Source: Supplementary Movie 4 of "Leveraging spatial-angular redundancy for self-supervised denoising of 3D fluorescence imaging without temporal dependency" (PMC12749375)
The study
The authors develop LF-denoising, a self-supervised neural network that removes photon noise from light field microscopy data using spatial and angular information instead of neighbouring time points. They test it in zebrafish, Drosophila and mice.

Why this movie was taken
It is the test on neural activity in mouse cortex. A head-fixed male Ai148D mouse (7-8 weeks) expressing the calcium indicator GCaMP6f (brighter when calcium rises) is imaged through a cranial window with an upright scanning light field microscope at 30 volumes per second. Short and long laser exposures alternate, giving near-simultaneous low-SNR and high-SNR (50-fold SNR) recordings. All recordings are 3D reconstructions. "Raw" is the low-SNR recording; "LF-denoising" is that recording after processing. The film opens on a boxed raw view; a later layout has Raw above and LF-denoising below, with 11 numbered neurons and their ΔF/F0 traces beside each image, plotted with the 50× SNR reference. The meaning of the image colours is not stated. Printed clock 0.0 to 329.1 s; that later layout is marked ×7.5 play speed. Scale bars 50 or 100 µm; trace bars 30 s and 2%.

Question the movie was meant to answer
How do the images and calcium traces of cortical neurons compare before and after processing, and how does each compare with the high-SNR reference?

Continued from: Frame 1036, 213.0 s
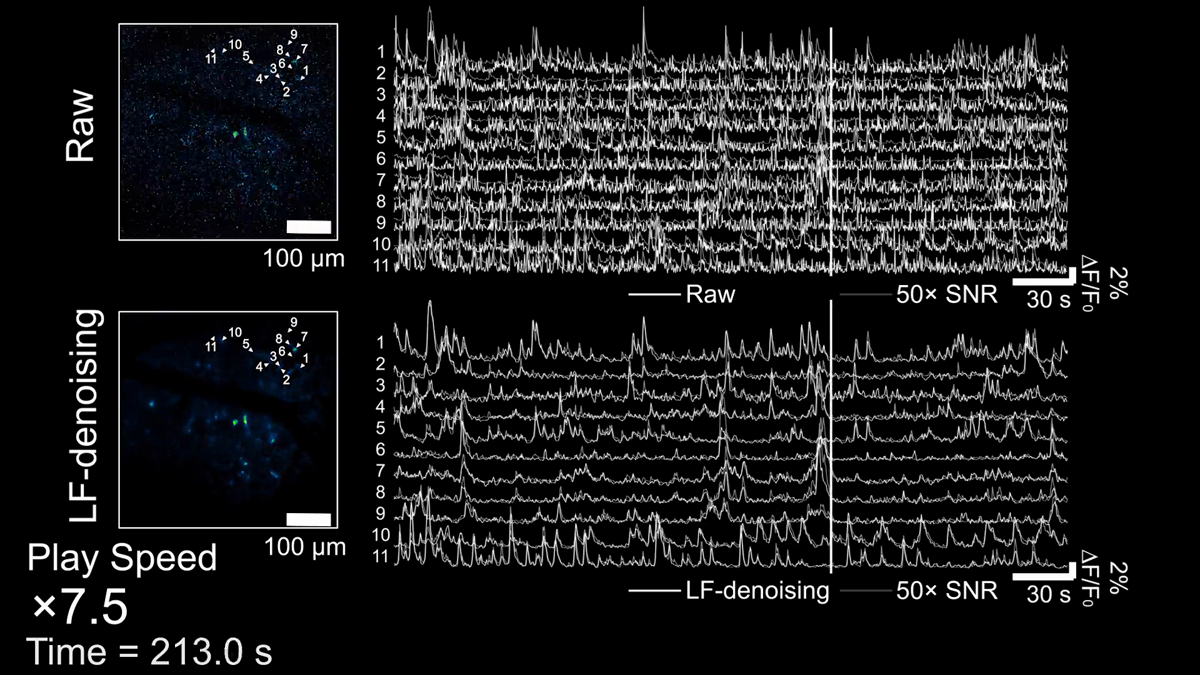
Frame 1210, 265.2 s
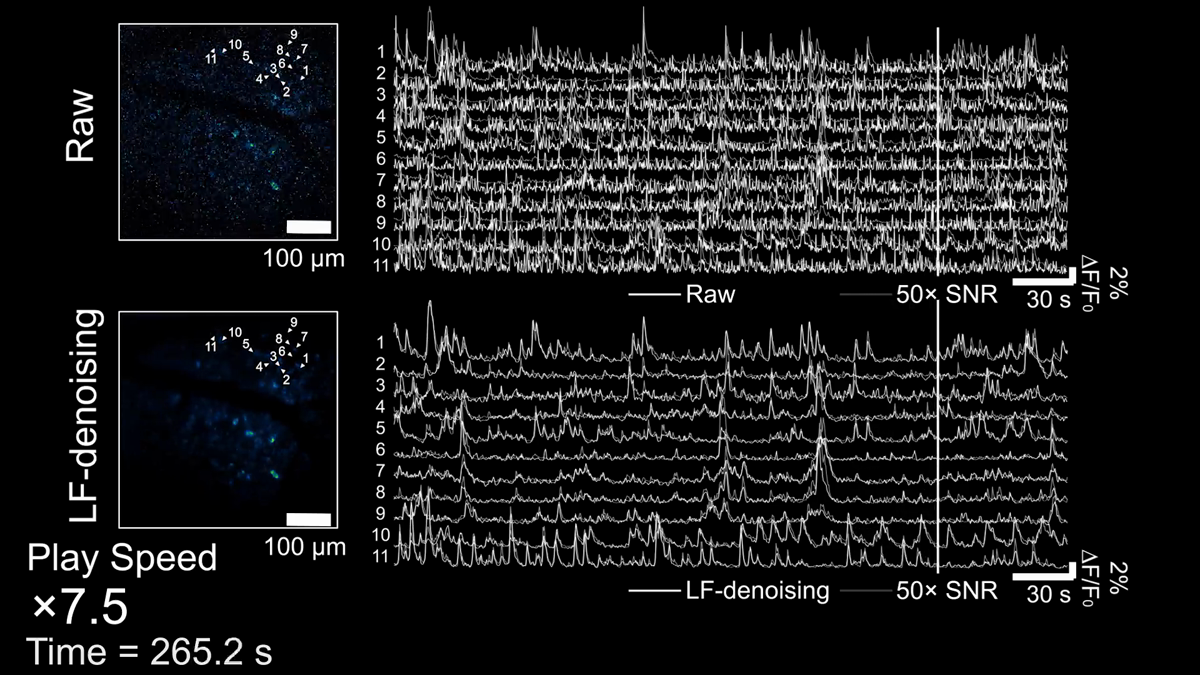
The cortical network returns to sparse firing after the shared surge, with activity passing between small sets of cells. Neurons 6 to 8 stay near baseline, whereas neurons 1 and 5 produce two brief transients almost together, near 225 and 231 s. They also peaked close together near 68 s, so they may share synaptic input. Neuron 6, lying near the line between them, shows at most a small bump, so scattered light or a common neuropil signal is a poor explanation. The high-SNR reference shows these paired peaks too.

Neuron 10 keeps firing in separate transients that rise within about a second and take roughly 2 s to halve. That is several times longer than the fade of GCaMP6f after one spike in other cortical recordings, so each transient probably reports a burst or continued firing, with slow calcium clearance possibly adding to it.

Across the vessel, the ring-shaped cell flares near 220 s. The pair bright at 213 s fades, but one of them is active again from about 230 to 243 s. Most somata are dim by 248 s. Near 250 s the ring-shaped cell flares once more with its process, together with the elongated soma and one of a small group beside it, and by 265 s the elongated soma, farther from the vessel, stands out again. Traces 1 to 9 stay low at these times, which points to local activity rather than a field-wide change.

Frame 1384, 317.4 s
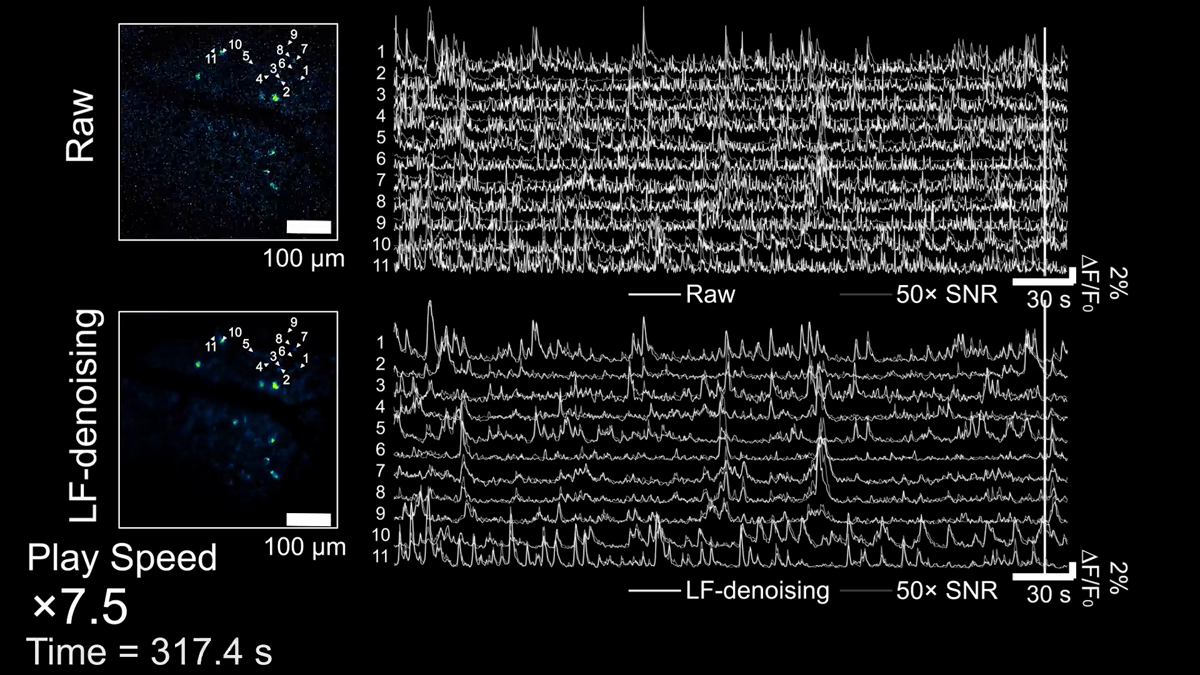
The cortical network moves from sparse firing into another active spell, with the strongest signal now on the numbered side of the vessel. Near 271 s the ring-shaped cell and the soma below label 4 flare together, then most other cells dim while neurons 1 and then 5 begin runs of repeated transients and neuron 3 peaks near 289 s.

Near 308 to 311 s much of the numbered side is active at once. A large unnumbered soma between labels 4 and 2, toward the vessel, flares to the limit of the display, in the raw volume too. The small soma below label 2 and the one below label 4 flare with it, neurons 1, 2 and 5 peak, and the nearby neuropil brightens. Neuron 2, raised only once before, between about 22 and 28 s, shows a large, broad rise that the high-SNR reference follows. Its breadth suggests sustained or repeated firing that loads calcium faster than pumps clear it. Spill from the intense neighbour could contribute, but neuron 2 stayed flat when that cell was active near 52 s, so they are probably separate cells, perhaps driven together.

Traces 6 to 8 stay low, so this activity is local to part of the network rather than field-wide. By 317 s neuron 2 is nearly back to baseline, while the intense neighbour, neuron 10 and an unnumbered soma below label 11 are still bright.

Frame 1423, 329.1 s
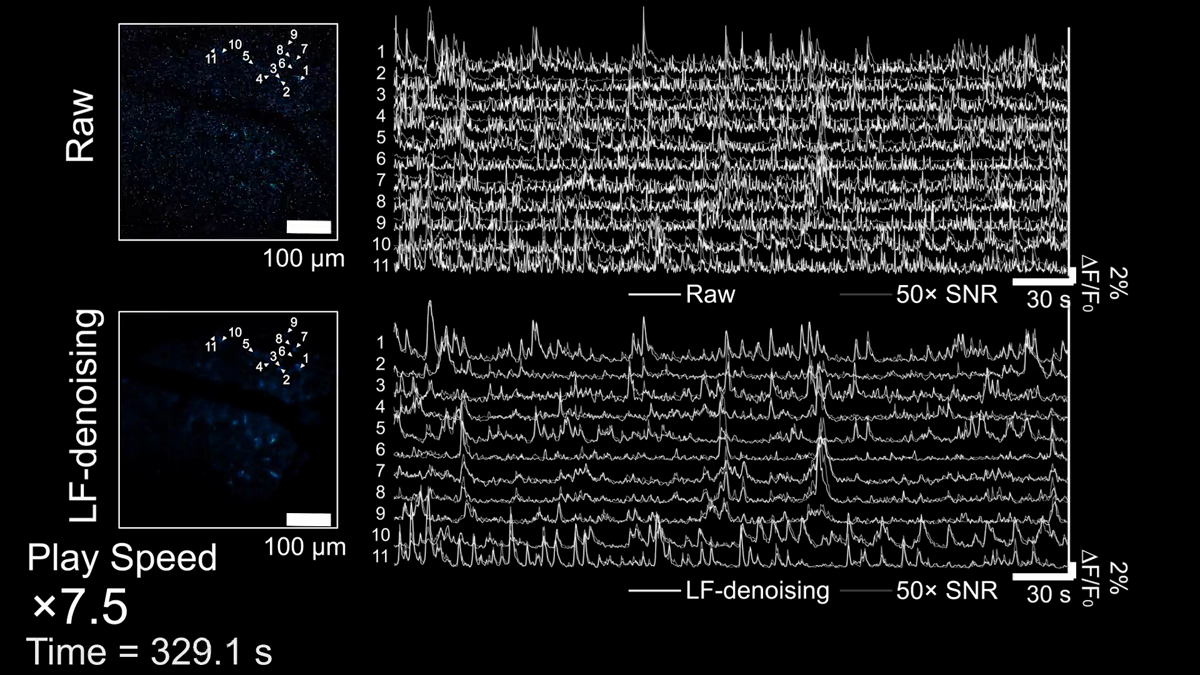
The cortical network ends the recording with one more brief, partly shared surge, then relaxes. The intense soma between labels 4 and 2 falls by nearly half within 2 s of 317.4 s and reaches baseline over the next few seconds, and neuron 10 and the soma below label 11 fade over about 5 s, as expected when firing stops and calcium is cleared. By 321 s several somata across the vessel brighten, with a slight rise in the surrounding neuropil, and the elongated soma far from the vessel becomes the strongest. It is visible in the raw volume too.

Neurons 2 and 5 to 8 peak near 321 s and neuron 9 about a second later. Neuron 1 rises only slightly then and has its own separate peak near 327 s, while the ring-shaped cell stays low. This fits shared input recruiting a subset of cells, more weakly than near 208 s, though the neuropil may add to the synchrony.

By 325.5 s most somata and the neuropil are dimming, and at 329.1 s only a faint group remains across the vessel. After so many recoveries, this is probably another return toward resting calcium rather than bleaching, but the recording ends before that can be tested.

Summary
Cortical neurons in this mouse report their firing through GCaMP6f. Spikes open voltage-gated calcium channels, the indicator brightens, and it dims as calcium is pumped out.

Two patterns of activity alternate. In shared surges near 33, 160 and 208 s, and more weakly near 322 s, neurons 6 to 8 and several others rise within a few seconds, together with somata across the vessel and, except for only a slight rise in the last, the neuropil. Between surges, cells fire separately: neurons 10 and 11 in repeated transients, and the ring-shaped cell in isolated flares with its process, near 47, 59, 94 to 100, 128, 187, 220, 250 and 271 s. That cell stays out of the surges. Near 308 to 311 s a local burst involves neurons 1, 2 and 5 and the somata beside them, without neurons 6 to 8.

Shared input or arousal changes probably drove the surges, with cell-specific firing between them. The indicator-free vessel stayed in place and dim cells repeatedly recovered, so movement or bleaching is unlikely to explain most changes. Few somata were bright at 329.1 s.

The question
The movie answers this partly. In the raw traces most transients of a few percent sink into the noise, and only large ones, such as those of neurons 7 and 8 near 208 s, stand out. After processing, baselines are quiet and the larger peaks keep the timing of the high-SNR reference. Their heights are less faithful: neuron 8 near 170 s and neuron 11 near 303 s reach only about half the reference, and brief reference transients of 1.5 to 2% (neuron 4 near 260 s, neuron 2 near 275 s, neuron 8 near 292 s) almost disappear. Processing thus removes false fluctuations but also damps some brief, small events.

In the images, processing removes speckle and reveals dim somata and the vessel's edge. In bright somata, raw and processed time courses nearly coincide (correlation above 0.9), so the gain is greatest in dim cells such as 6, 8 and 9 (0.5 to 0.7). No high-SNR image is shown beside them, so the faint somata remain unconfirmed. All 11 neurons lie on one side of the vessel, and the movie itself gives no measure of agreement.

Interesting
1. Neurons 1 and 5 peak close together near 68, 225 and 231 s. Their image time courses correlate (0.46, above the 0.16 that 95% of time-shifted copies stay below), also outside the surges, while neurons 1 and 6 do not. They may share synaptic input. Confidence is moderate that they are coupled and low on the cause, because neuron 5 also follows the neuropil. Test by stimulating one cell optically while recording the other.

2. The surges recruit the same cells repeatedly, including a compact soma across the vessel near 34, 162 and 210 s, while neurons 10 and 11 and the ring-shaped cell take little part. This could be selective recruitment by arousal or movement. The shared rise is well supported, its cause is not, and neuropil may inflate it. In other recordings of mouse visual cortex, neuropil signal is coherent over at least 200 µm [PMC5519560]. Test with pupil and running records, neuropil subtraction and a calcium-insensitive fluorophore.

3. The ring-shaped cell's processes brighten with its soma during isolated flares, two of them near 187 s, possibly from bursts propagating back into dendrites. Confidence is moderate for bursting and low for propagation. Test with simultaneous electrical recording and fast two-photon imaging of soma and dendrite.

